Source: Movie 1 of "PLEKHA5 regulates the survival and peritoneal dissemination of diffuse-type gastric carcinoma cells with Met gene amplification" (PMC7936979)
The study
The authors work with human diffuse-type gastric carcinoma cell lines that carry amplification of the Met receptor gene. They use siRNA to lower Met or PLEKHA5, a protein they found in a search for tyrosine-phosphorylated proteins, and test the effects on the cells.

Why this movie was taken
It is the control of a set of three (control, Met and PLEKHA5 siRNA). 58As9 cells were transfected with control siRNA for 2 days, then stained and filmed in an IncuCyte live-cell system with a 10× objective. The left panel is phase contrast; the right panel is fluorescence. Red (NucLight Red BacMam) marks nuclei; green (Annexin V reagent) marks cells undergoing apoptosis. One frame per hour, 72 h in total, played at 10 frames per second. No clock or scale bar is visible in the first and last frames.

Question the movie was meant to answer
Over three days, what happens to the cells given control siRNA, and do any become Annexin V-positive; if so, how many and when?

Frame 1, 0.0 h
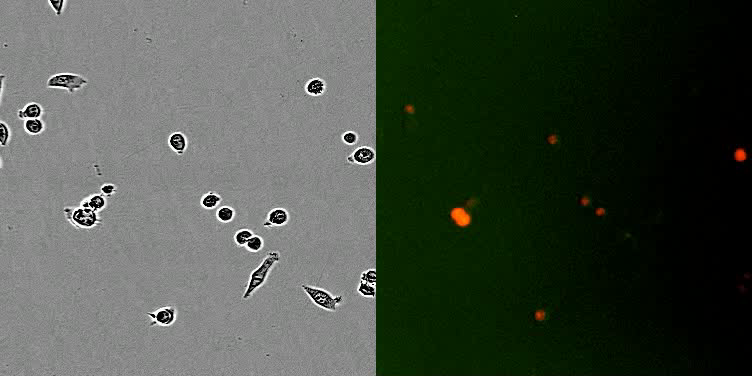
These gastric carcinoma cells carry extra copies of the Met gene. In other Met-amplified cancers, the overproduced receptor tyrosine kinase activates itself with little or no ligand, driving growth and survival through pathways such as ERK and AKT, and cells often die when it is lost. The companion movies ask whether removing Met or PLEKHA5 kills these cells; here control siRNA should leave both proteins in place, giving the baseline for death. Annexin V reports phosphatidylserine, which healthy cells keep on the inner membrane leaflet and apoptotic cells expose; it can also enter cells whose membrane has ruptured.

At the start, about twenty cells sit sparsely as singles, pairs and small clusters. Many are round with short protrusions, while a few are spread and spindle-shaped. The round cells are probably loosely attached or still spreading after plating, and some could be in mitosis; rounding alone does not mean death, and most lack Annexin V signal. Only faint traces appear, beside one cluster and near a central pair, too weak against the uneven background to call apoptosis. NucLight marks fewer than half the cells, very unevenly, as expected if baculovirus delivery varies, so unlabelled cells are not missing nuclei. One clustered cell has a bright two-lobed nuclear signal, either two nuclei or two touching cells.

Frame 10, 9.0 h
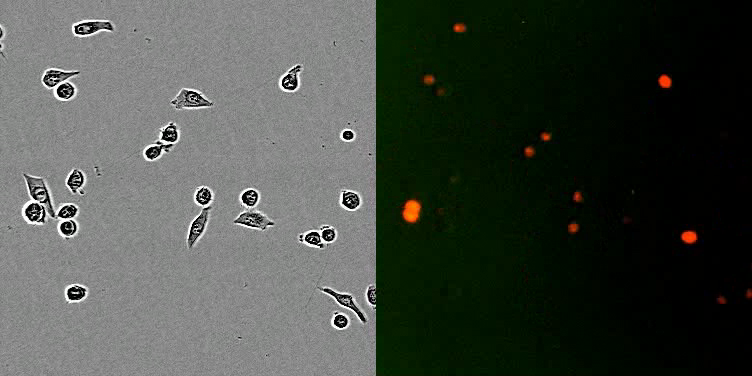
The control cells stay alive, and most keep moving and changing shape. Individual cells switch between compact and elongated forms within hours, through repeated protrusion, adhesion and contraction, and clusters exchange neighbours. Rounding therefore looks like a recurring state of these weakly attached cells more than slow recovery from plating.

At least one cell probably divided: a solitary labelled cell low in the field was followed by 2 h by two adjacent cells with dimmer nuclei, which then travelled upward together, staying close to each other. Other cells entered over the edges, including one with a strongly labelled nucleus, so the rise to about 25 cells is not all proliferation.

The two-lobed nuclear signal turned as a unit inside one large round cell, favouring a binucleate cell over two touching cells.

No cell gained clear Annexin V signal; a faint speck drifted with a living cell. One small, round, unlabelled cell barely moved and may be non-viable, but Annexin V gives no evidence of apoptosis there.

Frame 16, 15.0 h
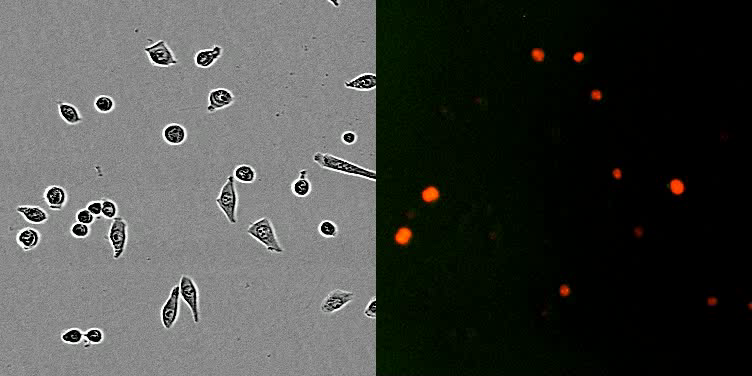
The control cells are dividing, and the brightly labelled binucleate cell shows it most clearly. By 10 h its NucLight signal had changed from two lobes to one smooth disc filling the rounded cell, as expected when both nuclear envelopes break down and release the nuclear reporter into the cytoplasm. The cell stayed this way at 11 h; by 12 h two cells lay side by side, each with one compact nuclear mass, and they have since moved apart. Mitosis thus took roughly one to three hours. If both chromosome sets shared one spindle, each daughter would carry extra DNA, but the reporter does not measure ploidy, and each daughter's signal is oval rather than round, so a second nucleus in each is possible.

At least five round cells with little or no label also became pairs of smaller cells between 11 and 13 h, probably by division; two of these pairs now form a tight group of four. Some of the rounding I attributed to weak attachment was therefore mitotic.

Annexin V still marks no cell clearly, and the small immobile cell remains smooth, dark and negative.

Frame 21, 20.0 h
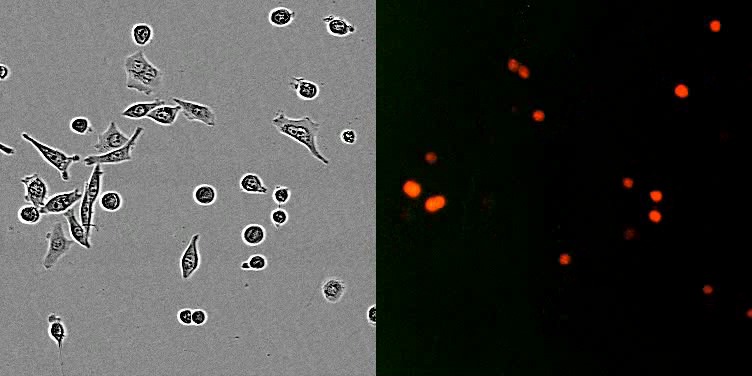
The control cells are still proliferating, and one division suggests how binucleate cells can arise here. A labelled cell near the top rounded up at 16 h as its NucLight signal became larger and dimmer, then appeared as two touching cells at 17 h. From 18 h both nuclei sit side by side within what looks like one broad, spread cell. Cytokinesis probably failed, the furrow relaxing before the daughters separated, although two tightly joined daughters could look similar.

Another brightly labelled cell followed: its signal filled the rounded cell at 18 h, and it was two round cells by 19 h, which still lie close together. A round unlabelled cell low in the field probably divided by 20 h. These events, plus labelled cells entering from the left and right edges, raise the count to roughly 35.

The cells of the left-hand cluster and those nearby have spread into spindle shapes and linked into loose chains. The small immobile cell has probably died: its smooth, dark body became irregular at 16–17 h and is now a ragged, granular remnant. It gained no Annexin V signal, so this stain can miss a death. No other cell is clearly Annexin V-positive.

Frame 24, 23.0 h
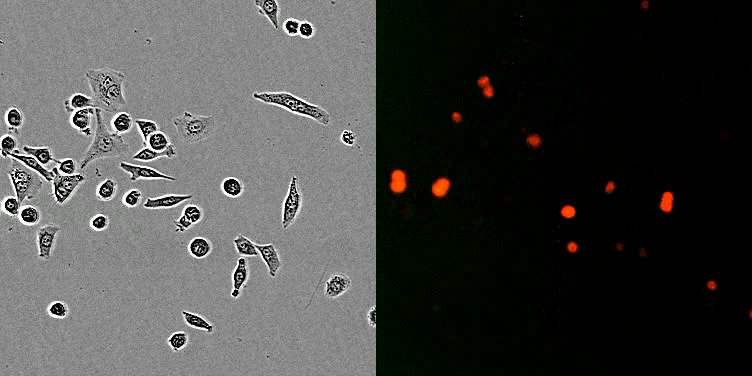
The control cells keep proliferating, but cytokinesis is sometimes reversible. The two bright cells that formed at 19 h were still joined by a narrow connection at 21 h; by 22 h both nuclei lay inside one elongated cell. The intercellular bridge probably never underwent abscission, letting the cytoplasm merge again. The two nuclei near the top still share one broad cell, strengthening the case for failed cytokinesis there.

The two bright daughters born at 12 h have spread, and each now shows a two-lobed nuclear signal although neither rounded up again. The binucleate state was therefore probably passed to both at that division rather than made by a new failure.

Other divisions hold: a weakly labelled round cell became two by 21 h, and its daughters have spread and separated. Unlabelled round cells near the centre and upper edge probably divided too. A labelled round cell now has a larger, dimmer nuclear signal, possibly entering mitosis.

One bright, rounded cell crossed several cell diameters per hour, consistent with weak adhesion, though passive drift cannot be excluded. About 40 cells are present, none clearly Annexin V-positive.

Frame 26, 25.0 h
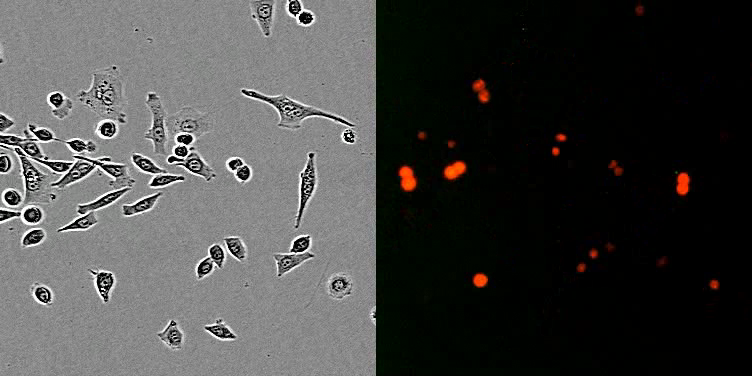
The control cells divide in a burst: four labelled cells each became two within these two hours. The cell suspected of entering mitosis at 23 h confirms it. At 24 h its NucLight signal held a bright bar, probably chromosomes aligned at the metaphase plate with some reporter bound, and by 25 h two compact nuclei lay in two touching cells. Two others had divided by 24 h into pairs that were dim at first, as expected while reporter is still returning to re-forming nuclei; a fourth followed by 25 h.

Daughters here can stay tethered. The pair at the upper edge pulled apart on a thin thread at 24 h, then rounded and touched again, as if an uncut bridge held them. This supports delayed abscission as a route to binucleate cells, several of which persist without dividing.

The fast-moving bright cell now has pointed protrusions, favouring active crawling over drift. About 45 cells are present, none clearly Annexin V-positive.

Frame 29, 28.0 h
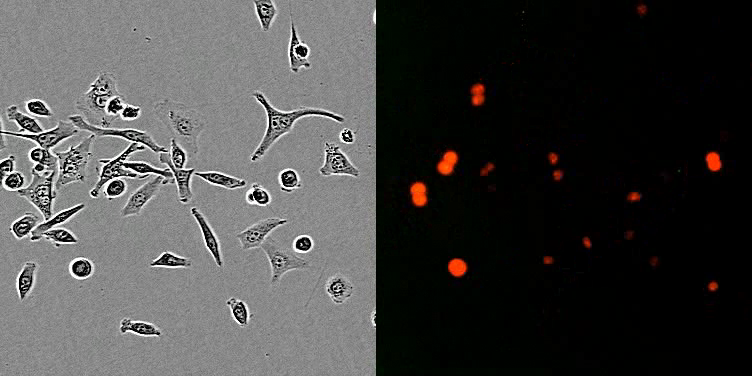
The control cells keep cycling, and the fast-moving bright cell has now entered mitosis. It withdrew its pointed protrusions by 27 h and is now round, its NucLight signal a wider, even disc filling most of the cell, as expected after nuclear envelope breakdown. A migrating cell can thus stop and divide within a few hours.

An unlabelled cell beside the broad binucleate cell stayed round from 25 to 27 h and is now two small cells. The labelled daughters low in the center have moved apart and spread, so that division probably completed. The newer pair right of center has not separated: its nuclei now nearly touch, either through another cytokinesis failure or because the daughters are pressed together.

The brightly labelled binucleate cells persist without dividing, and the right-hand one changed from spindle to three-armed to polygonal while moving, so two nuclei do not prevent adhesion or migration. No cell is clearly Annexin V-positive.

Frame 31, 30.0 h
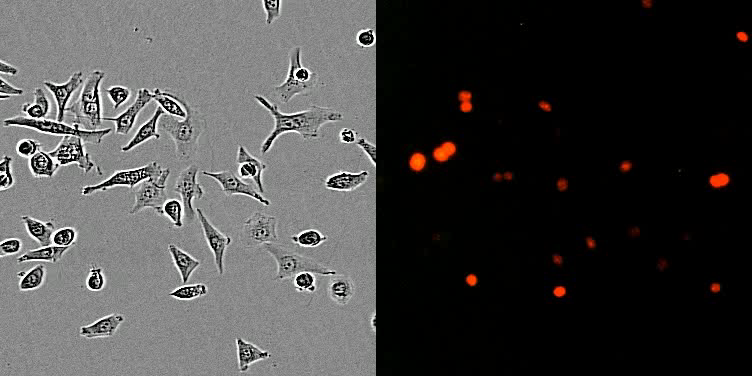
The control cells keep proliferating and dispersing. The fast-moving bright cell finished mitosis: by 29 h its nuclear signal had condensed into two compact nuclei in separate cells. By 30 h one daughter was several cell diameters away and already spindle-shaped, while the other stayed small and compact. This division looks complete, unlike the tethered ones, and at least one daughter could crawl almost immediately after cytokinesis.

In the left cluster, one bright pair of nuclei merged into a single oval by 29 h. It does not fill the rounded cell, so the nuclei are probably overlapping, although early mitosis cannot be excluded. The binucleate cell near the top narrowed from a broad sheet into a spindle without dividing, so it still remodels its cytoskeleton and adhesions.

Two weakly labelled neighbors near the center also moved far apart. Another bright cell entered from the right edge, so not all newcomers are daughters. No cell is clearly Annexin V-positive.

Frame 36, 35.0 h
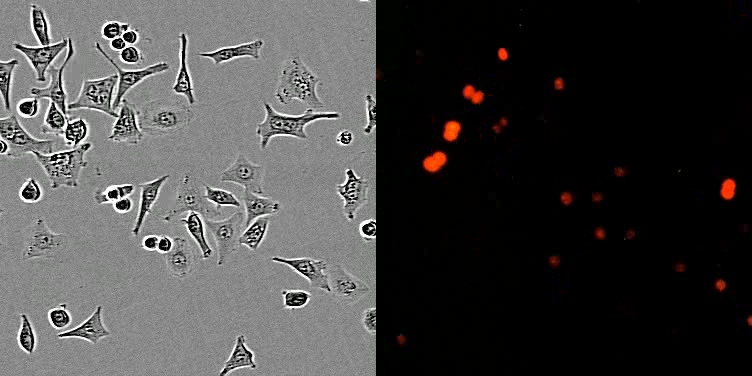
The control cells keep proliferating, and both daughters of the fast-moving bright cell inherit its motility. The spindle-shaped one crawled down and was gone from the field by 33 h, probably over the lower edge. The compact one probably travelled up past the left cluster to a knot of round cells near the top. Rounding after division therefore did not delay movement for long.

An unlabelled round cell in the lower center became a pair of small cells by 34 h, which still touch. Another, farther right, became two by 32 h, but only one larger cell is evident there from 34 h. This could be another reversed cytokinesis, or one daughter may have moved off.

The merged nuclei in the left cluster separated into two lobes again from 31 h without a division, which supports overlap and argues against early mitosis. The bright binucleate cells still have not divided, yet keep reshaping and moving, so they remain viable. No cell is clearly Annexin V-positive; the granular remnant of the small immobile cell stays unlabelled and uncleared.

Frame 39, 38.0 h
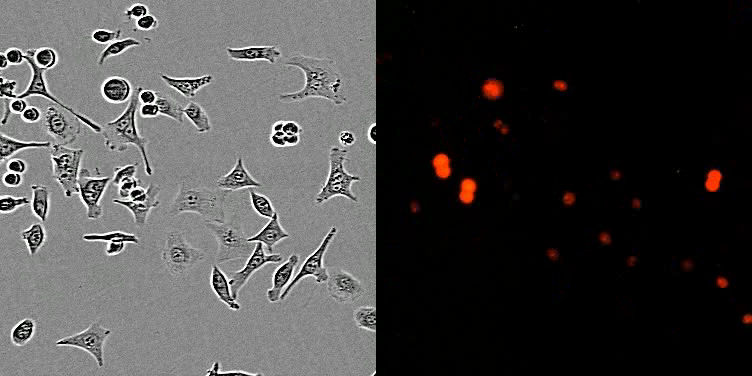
The control cells are still dividing, and one unlabelled cell divided into four. The armed, spread cell at upper right rounded into a large sphere by 37 h; at 38 h four small, similar-sized round cells sit in its place. This is probably a multipolar mitosis. In other cells, extra centrosomes, often left by failed cytokinesis, can build several spindle poles and furrows. Apoptotic fragmentation is less likely, given four near-equal cells and no Annexin V signal, but their survival is still to be seen.

A bright binucleate cell has also entered mitosis, so my notes that these cells persist without dividing no longer hold for all of them. It is the cell near the top that formed when two daughters merged at 17–18 h, so a failed cytokinesis here delayed but did not stop the cycle: about 20 h later it rounded up with its nuclei pressed together (37 h), then its NucLight signal merged into one broader, dimmer disc, as after envelope breakdown.

A round unlabelled cell nearby became two by 37 h. The compact bright daughter probably left over the upper edge. No cell is clearly Annexin V-positive.

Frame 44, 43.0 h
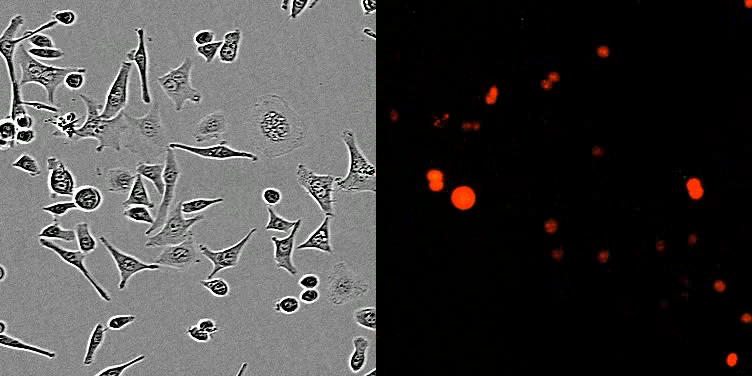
Some control cells are becoming larger and multinucleate because failed divisions feed into further abnormal ones. The four unlabelled sisters were two connected bodies by 39 h and one spread cell by 40 h; this is now a broad, flat cell whose granular centre probably holds several nuclei. It survived, which argues further against apoptotic fragmentation.

The bright binucleate cell born of the merger at 17–18 h left mitosis by 39 h as three small round bodies with a knot of nuclei, and by 40 h two spread cells each held a pair. Multipolar division followed by partial furrow regression is probable. A second binucleate cell rounded by 42 h, NucLight filling it, and is still in mitosis.

One weakly labelled cell at left is probably dying by apoptosis: a flat cell with one intact nucleus at 40 h, it had collapsed into a ball of blebs with a broken nucleus by 41 h, and its fragments then scattered. Yet Annexin V remains unclear, even here.

The granular remnant of the small immobile cell was touched by a living neighbour's process at 40 h, as another spread cell closed in, and was gone at 41 h. One of them probably engulfed it, though detachment is possible.

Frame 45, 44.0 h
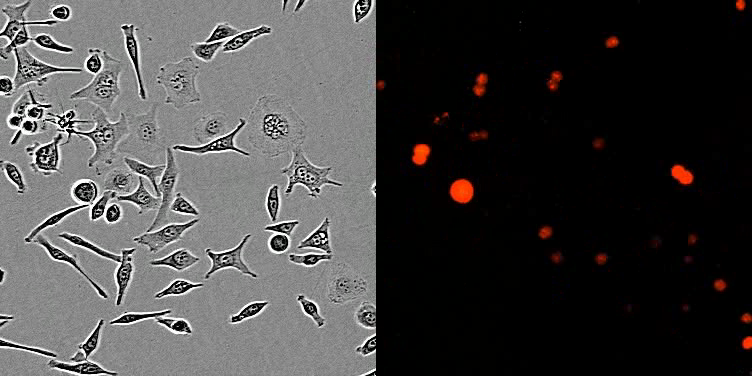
The control cells are still cycling, but the second bright binucleate cell is slow in mitosis. It stays round with NucLight filling it, now at least two hours after it was first seen rounded, whereas most labelled cells with a single nucleus were seen in mitosis in only one hourly frame. Extra chromosomes and spindle poles may be delaying attachment, which would keep the spindle checkpoint active; the binucleate cell that divided by 12 h took one to three hours. A weakly labelled cell at lower right has probably just entered mitosis: it changed from angular to round while its nuclear signal became fainter and more diffuse.

Several small round cells in the lower field have given way to spindle-shaped ones within this hour, probably in part new daughters re-spreading after division. The upper binucleate cell broadened from a spindle into a polygon as its two nuclei moved slightly apart. The broad product of the failed four-way division remains spread and intact.

The dying cell at left has shrunk into knobs and thin processes around scattered nuclear fragments. It still lacks clear Annexin V signal, so morphology remains the only evidence for its death.

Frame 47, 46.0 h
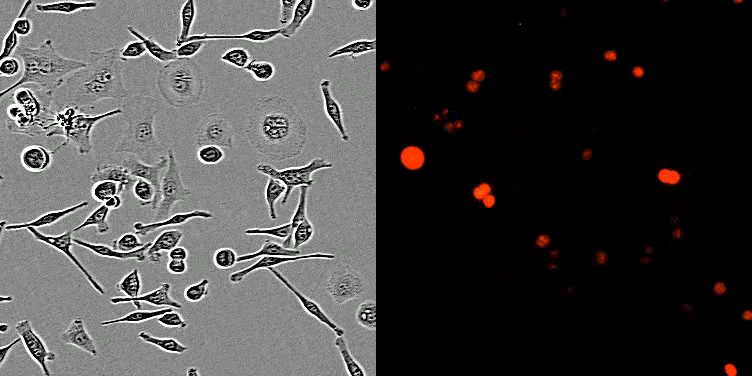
The second bright binucleate cell has ended its mitosis with an abnormal, violent cytokinesis. At 45 h its surface bulged into irregular lobes filled with NucLight; by 46 h three compact nuclei had formed, apparently two in a larger round cell and one in a small sister. Probably a multipolar spindle divided the chromosomes unevenly and one furrow failed. The blebbing could suggest apoptosis, but re-formed round nuclei and no clear Annexin V argue for cortical contraction at mitotic exit. Its mitosis took about three hours.

The other bright binucleate cell in the left cluster, probably its sister from the 12 h division, rounded by 45 h with NucLight filling it and remains in mitosis. Ordinary division is faster: the weakly labelled cell at lower right had two spread daughters by 45 h, and a weakly labelled cell in the lower center was still spread at 45 h but is two small round cells at 46 h.

A labelled cell from the upper right crawled rapidly inward, covering about three cell diameters in the hour with a spiky fringe at its front. The dying cell's remnants now touch a living binucleate neighbor, but engulfment is not evident.

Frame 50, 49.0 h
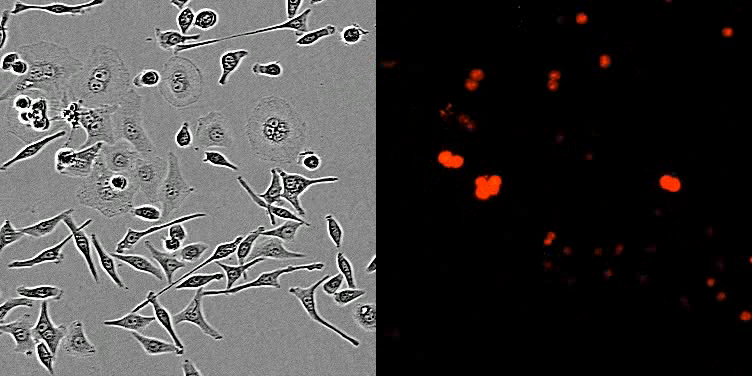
The control cells show a repeating pattern: a binucleate cell enters mitosis, exits it violently, and divides unequally without dying. The bright cell in the left cluster was round with NucLight filling it at 46 h. By 47 h it had burst into several lobes, and by 48 h two round cells with compact nuclei lay side by side. By 49 h they are pressed together, one still round and one spreading, so whether they stay separate is open. The earlier divider has flattened into one broad cell with about three crowded nuclei, and its small sister from 46 h persists as a dark round cell resting on top with its own nucleus. Both survived strong blebbing, which supports disordered furrowing over apoptosis.

The broad product of the four-way division now shows several rounded bodies at its centre, probably separate nuclei.

Cells without visible multinucleation still divide cleanly: at least three new pairs formed by 47–48 h, and their daughters were separate and elongated by 49 h. The lower field is filling with spindle-shaped cells. The dying cell's nuclear fragments persist, but no cell is clearly Annexin V-positive.

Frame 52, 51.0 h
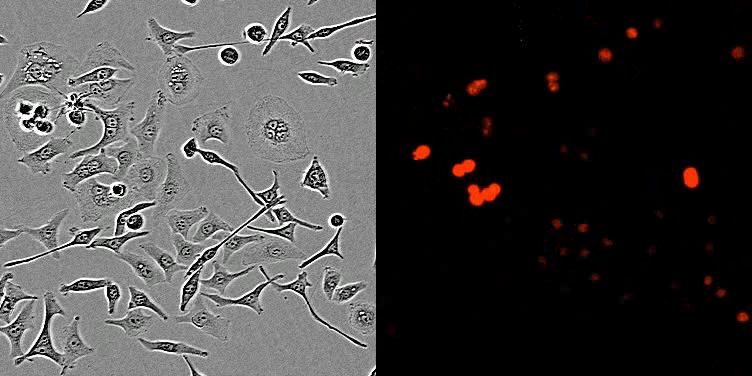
The control cells show that disordered divisions leave chromosome-damaged but living products. In the left cluster, the two products of the 47 h mitosis have come apart unequally: by 50 h one strongly labelled nucleus sits in its own cell while the other cell holds a pair, and by 51 h small NucLight bodies lie beside the single nucleus. These are probably micronuclei from lagging chromosomes; the dying cell's fragments lie separately, more than a cell diameter away. The neighboring multinucleate cell stays flat with about three nuclei, and the fourth in the row belongs to the small sister resting at its edge. The right-hand bright nuclei become one oval, but their cell is not rounded, so overlap is likelier than mitosis.

Ordinary divisions continue: a labelled pair in the lower center separated by 50 h and spread, while an elongated cell near the top rounded by 51 h with a broader, dimmer nuclear signal, probably entering mitosis.

The dying cell's nuclear fragments are fewer and fainter. The bright round bodies on or inside a flat cell nearby could be engulfed cells, but no cell is clearly Annexin V-positive.

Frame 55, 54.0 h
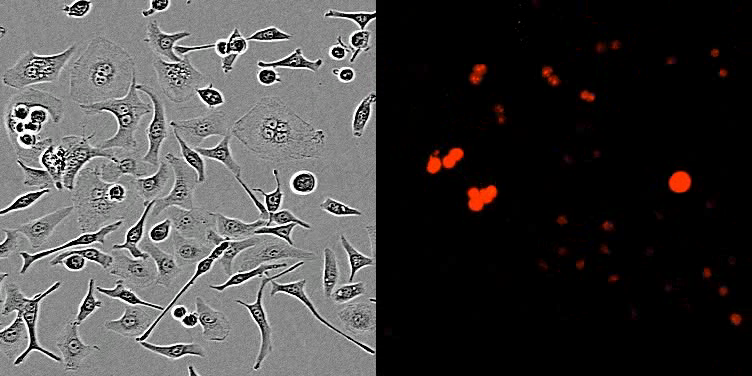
The control cells keep dividing, and the right-hand bright binucleate cell has now entered mitosis. By 52 h it was a sphere with NucLight filling it, and it remains so; the oval I read as overlap at 51 h was probably its nuclei drawing together just beforehand. This is the cell formed when two daughters merged at 22 h, so a second failed cytokinesis has led back to mitosis, here after about 30 h.

A labelled round cell at the upper center split by 52 h and its daughters pulled apart by 53 h, but by 54 h both nuclei lie together in one compact cell, probably another cytokinesis reversed through an uncut bridge. Other pairs, at the upper right by 52 h and upper and lower center by 54 h, remain two cells.

The small round sister on the flat multinucleate cell still carries its own nucleus as it shifts along the edge.

The dying cell's remnants now overlie the micronucleated cell, perhaps being carried or engulfed. No cell is clearly Annexin V-positive.

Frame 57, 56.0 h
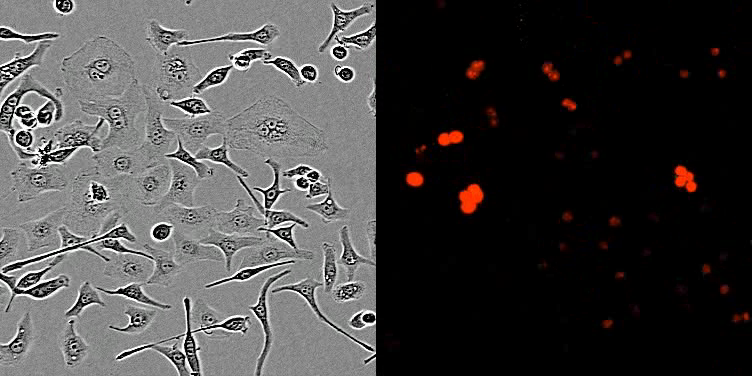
The control cells show another multipolar division, this time in the right-hand bright binucleate cell. Its NucLight-filled sphere had become a knot of small round cells by 55 h, and four compact nuclei in four cells are clear at 56 h. They stay crowded together, so whether they separate or re-fuse, like the earlier unlabelled foursome, is still open. This cell arose by failed cytokinesis at 22 h, and doubled centrosomes left by that failure could supply four spindle poles; in other human cells, regressed cytokinesis produces multinucleate cells that later divide multipolarly (PMC4891019).

Ordinary division continues: a labelled cell at lower right rounded by 55 h and was two by 56 h. The reversed pair at upper center now shares one spreading, spindle-shaped cell, supporting re-fusion.

The dying cell's NucLight fragments overlapped the micronucleated cell at 54 h and have since moved off; the small bodies seen beside its bright nucleus at 51–53 h are no longer distinct. On the flat multinucleate cell, the small sister has become irregular in outline, perhaps blebbing or reaching out. At the left edge, a cell curves around several round bodies, suggesting cell-in-cell enclosure. No cell is clearly Annexin V-positive.

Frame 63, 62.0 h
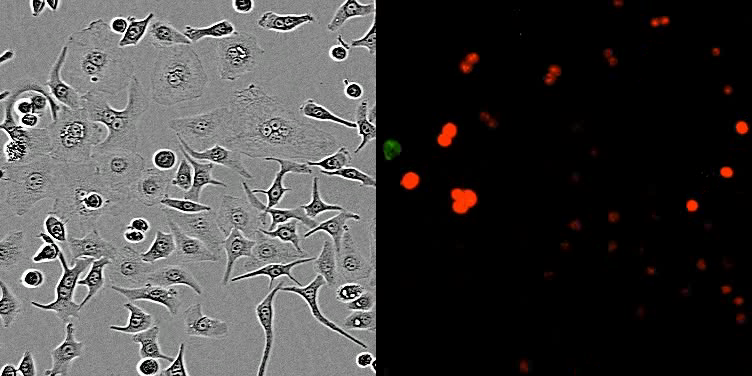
A control cell now becomes clearly Annexin V-positive, the first in 60 hours. An unlabelled round cell at the left edge, beside the one curving around round bodies, was blebbing by 59 h; faint Annexin V appeared at 60 h and outlined it by 61–62 h as it became a granular body. Blebbing before phosphatidylserine labelling fits apoptosis, though membrane rupture could add late signal. The earlier dying cell's NucLight fragments lay against this cell at 58 h but were separate, at the field's edge, at 59 h, so this is probably a second cell rather than the late stage of the first.

The bright four-way division resolved differently from the earlier foursome: its daughters strung out by 58 h and separated by 59 h. Three now crawl apart as separate cells; the fourth probably crossed the right edge. Multipolar daughters can thus survive at least hours, though probably with unequal chromosome sets.

Another labelled pair at upper center, apart at 58 h, has nuclei side by side from 59 h and now occupies one broad cell, probably another re-fusion. Ordinary divisions near the center finish within about an hour, but one round cell there has not divided since it rounded at 59 h.

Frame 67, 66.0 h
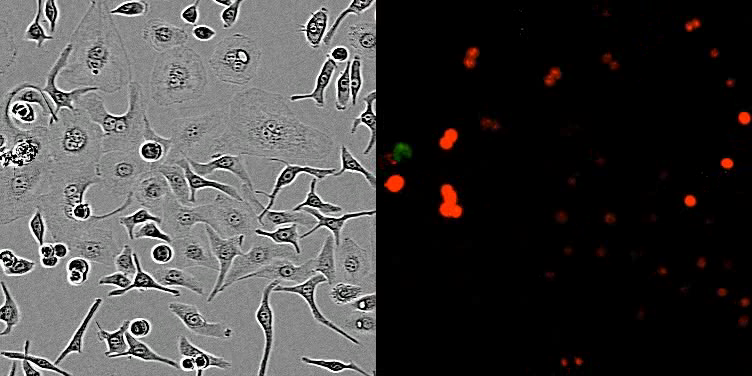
Annexin V-marked death stays confined to one small site while the rest of the control culture keeps dividing. The positive body remains for four more hours, granular and uncleared, its signal about a fifth below the 62 h peak, and no other cell becomes clearly positive. NucLight fragments reappear at the left edge from 63 h with their own granular debris and move beside it. This favours two separate corpses, although a new dying cell entering the field could also supply the fragments. The neighbouring curved cell still encloses round bodies, with fewer distinguishable by 64–66 h; engulfment remains possible.

Several spindle-shaped cells at lower left rounded and divided. One, a large sphere at 64 h, became three near-equal round cells at 65 h, probably another multipolar division; by 66 h only a larger and a smaller body are distinguishable there, so some may have merged. A labelled cell at the lower edge divided by 63–64 h.

The round cell near the center has now stayed a sphere for seven hours, which suggests mitotic arrest, and a second has been round since 64 h. The three bright daughters still visible from the four-way division remain separate and spread. The flat multinucleate cell's nuclei rearrange into a longer stack, without mitotic rounding.

